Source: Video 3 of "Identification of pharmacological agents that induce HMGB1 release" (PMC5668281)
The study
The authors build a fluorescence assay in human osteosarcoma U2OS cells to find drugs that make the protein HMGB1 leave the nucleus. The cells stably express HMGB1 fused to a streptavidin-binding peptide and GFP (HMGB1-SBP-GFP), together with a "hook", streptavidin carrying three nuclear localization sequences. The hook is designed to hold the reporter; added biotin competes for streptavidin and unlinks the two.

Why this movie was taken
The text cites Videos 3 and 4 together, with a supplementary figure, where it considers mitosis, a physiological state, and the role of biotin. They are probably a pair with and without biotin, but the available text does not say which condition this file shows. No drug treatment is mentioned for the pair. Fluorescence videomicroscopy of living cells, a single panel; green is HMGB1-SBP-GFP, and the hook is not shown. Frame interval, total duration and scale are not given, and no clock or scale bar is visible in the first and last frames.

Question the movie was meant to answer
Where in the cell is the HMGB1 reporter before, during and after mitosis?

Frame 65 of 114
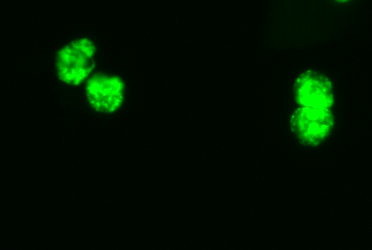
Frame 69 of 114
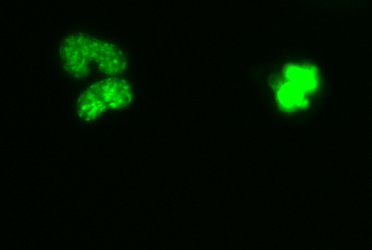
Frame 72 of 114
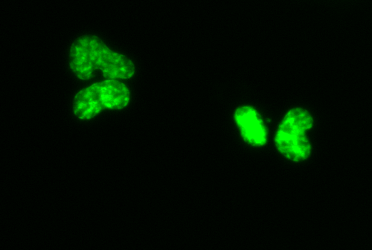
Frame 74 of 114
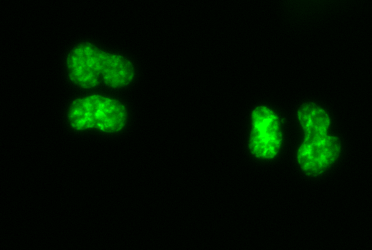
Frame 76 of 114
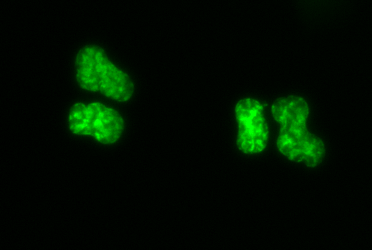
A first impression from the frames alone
Sister nuclei stay paired in both families; cytokinesis failure (binucleate cells) is not excluded. Seen: after each division the two nuclei part, slide, rotate round each other and meet again, but their gap never much exceeds about half a nuclear width. They repeatedly lie flank to flank with only a thin dark line between them (78-84, 101-104, 110-114). Earlier notes treated them as separate migrating cells, but no cell boundary, furrow or midbody is imaged. Inference: each pair could share one cytoplasm after furrow regression, or be two cells held by a long-lived intercellular bridge or by adhesion. Independent motile cells might have drifted apart over 40 or more frames, though the real time is unknown. If the cells are binucleate, the 'migration' of individual nuclei is movement inside one cell.

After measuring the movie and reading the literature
Sister nuclei stay close; one furrow seen
After two cancer cells divide, each pair of new nuclei stays side by side to the end of the film; one of the two divisions visibly pinches the cell in two, the other is undecided, and a companion film shows one pair of touching nuclei that belonged to separate cells, so closeness alone is no sign of failed division.

What cannot be shown comes first. No membrane or midbody is labelled, and after telophase no cytoplasm is measurable around the nuclei, with the baseline at zero from about frame 90. Whether the daughters later share a cytoplasm is therefore untested in both families.

What is seen is closeness, in 2 of 2 families. The left sisters are within 3 px of each other in 73% of frames and never more than 11 px apart; the right sisters reach 20.5 px at late anaphase and 19 px at frame 74, then close up. Nuclei average about 42 px across.

The first reader said that no furrow is imaged. In one of two divisions it is. Reporter that leaks at mitosis briefly outlines the cytoplasm. Compared at equal distance from chromatin, so that glare is matched, the left cell at frame 64 has 10.6 and 10.9 counts at its poles but 1.0 and 2.1 at its equator. The same nuclei in interphase show the opposite pattern, because glare adds up between them. The left cell was deeply pinched on both sides.

The right cell came out against my reading. At frame 71 its equator holds 7.1 and 7.4 counts, no less than its poles and above its controls. Either the furrow had barely begun or it never formed; the haze is nearly gone one frame later. I withdraw any furrow claim there.

Video 4 tests closeness itself, with one starting pair. Its nuclei stay at a median of 1 px, never more than 0.33 widths apart, for 97 frames. Then one enters mitosis at frame 98 in a bright rounded cytoplasm beside a dim neighbour that follows only about frame 112. One of one pair that looked binucleate was two cells. Whether they were sisters is unknown, and that film probably had biotin, inferred from Fig. 1. Its first daughters also stay near each other for the 13 frames that remain.

I judge two cells likely in the left family (about 90%), less so in the right (about 80%), both about 77%. The reader's cautious statement that binucleation is not excluded stands; using closeness as support for it does not. The cause of the closeness is untested.

The paper's text does not discuss it, nor do Figs 1, 3, 4 and 5; Fig. S4 was unavailable. Nearest in print, of papers opened, is the 70% of organoid sisters that remain neighbours. What is left as new is two more pairs in another cell line.

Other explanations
1. Cytokinesis failure in the right family only, about 12%: for, no cleft at frame 71 and equatorial signal as high as polar; against, frame 71 may simply precede ingression and one frame later the haze is nearly gone; Video 4 shows closeness is uninformative. 
2. Furrow regression in the left family only, about 3%: against, deep two-sided cleft at 64; late regression is unseen. 
3. Failure in both, about 8%: a shared cause such as light could link them; no drug is mentioned. Background rates: 4% binucleate in a DLD1 control line; binucleated cells stated absent in U2OS controls. 
4. Separate daughters held by an unusually long bridge: included within the two-cell outcome; not testable without a midbody label. 
5. Projection overlap exaggerates contact: wide-field edges merge, but a thin dark line is visible and centroid distances stay near one to 1.4 nuclear widths, so closeness itself is real.

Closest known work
Nearest: PMC5702049 (opened, passages): in intestinal organoids about 70% of mitotic sisters stay adjacent, 30% separate. Same: sisters staying neighbours. Differs: 3D epithelium rather than sparse U2OS. Left as new: only two more pairs in another line, no new principle.
PMC5192180 (opened, passages): DLD1 time-lapse of failed versus successful cytokinesis; 4% binucleate in wild-type Aurora B control, 12% in mutant. Differs: perturbed cells, outcome scored directly.
PMC3926685 (opened, passages): U2OS; binucleated cells stated not present in control or LAP2beta-knockdown clones. Differs: fixed morphology.
PMC3909275 (opened, passages): bridge maturation and binucleation on septin or anillin defects.
Other hits in checks were seen as abstracts only; none opened reports this for U2OS.

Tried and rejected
My earlier claim of separate cytoplasmic bodies in both families: withdrawn for the right family after the glare-matched test. Band profiles: dominated by plate glare; the mock-axis control at frame 60 was mis-centred and the Video 4 frame 114 axis ran through neighbouring nuclei, so neither is used, and the Video 4 furrows rest on visual inspection. Radial haze: detects mitotic haze, cannot decide interphase cytoplasm. Connected components merged touching sisters. Sister integrated-intensity ratio 0.88-1.08 in printed rows fits either one or two cells. Pair rotation fits either.

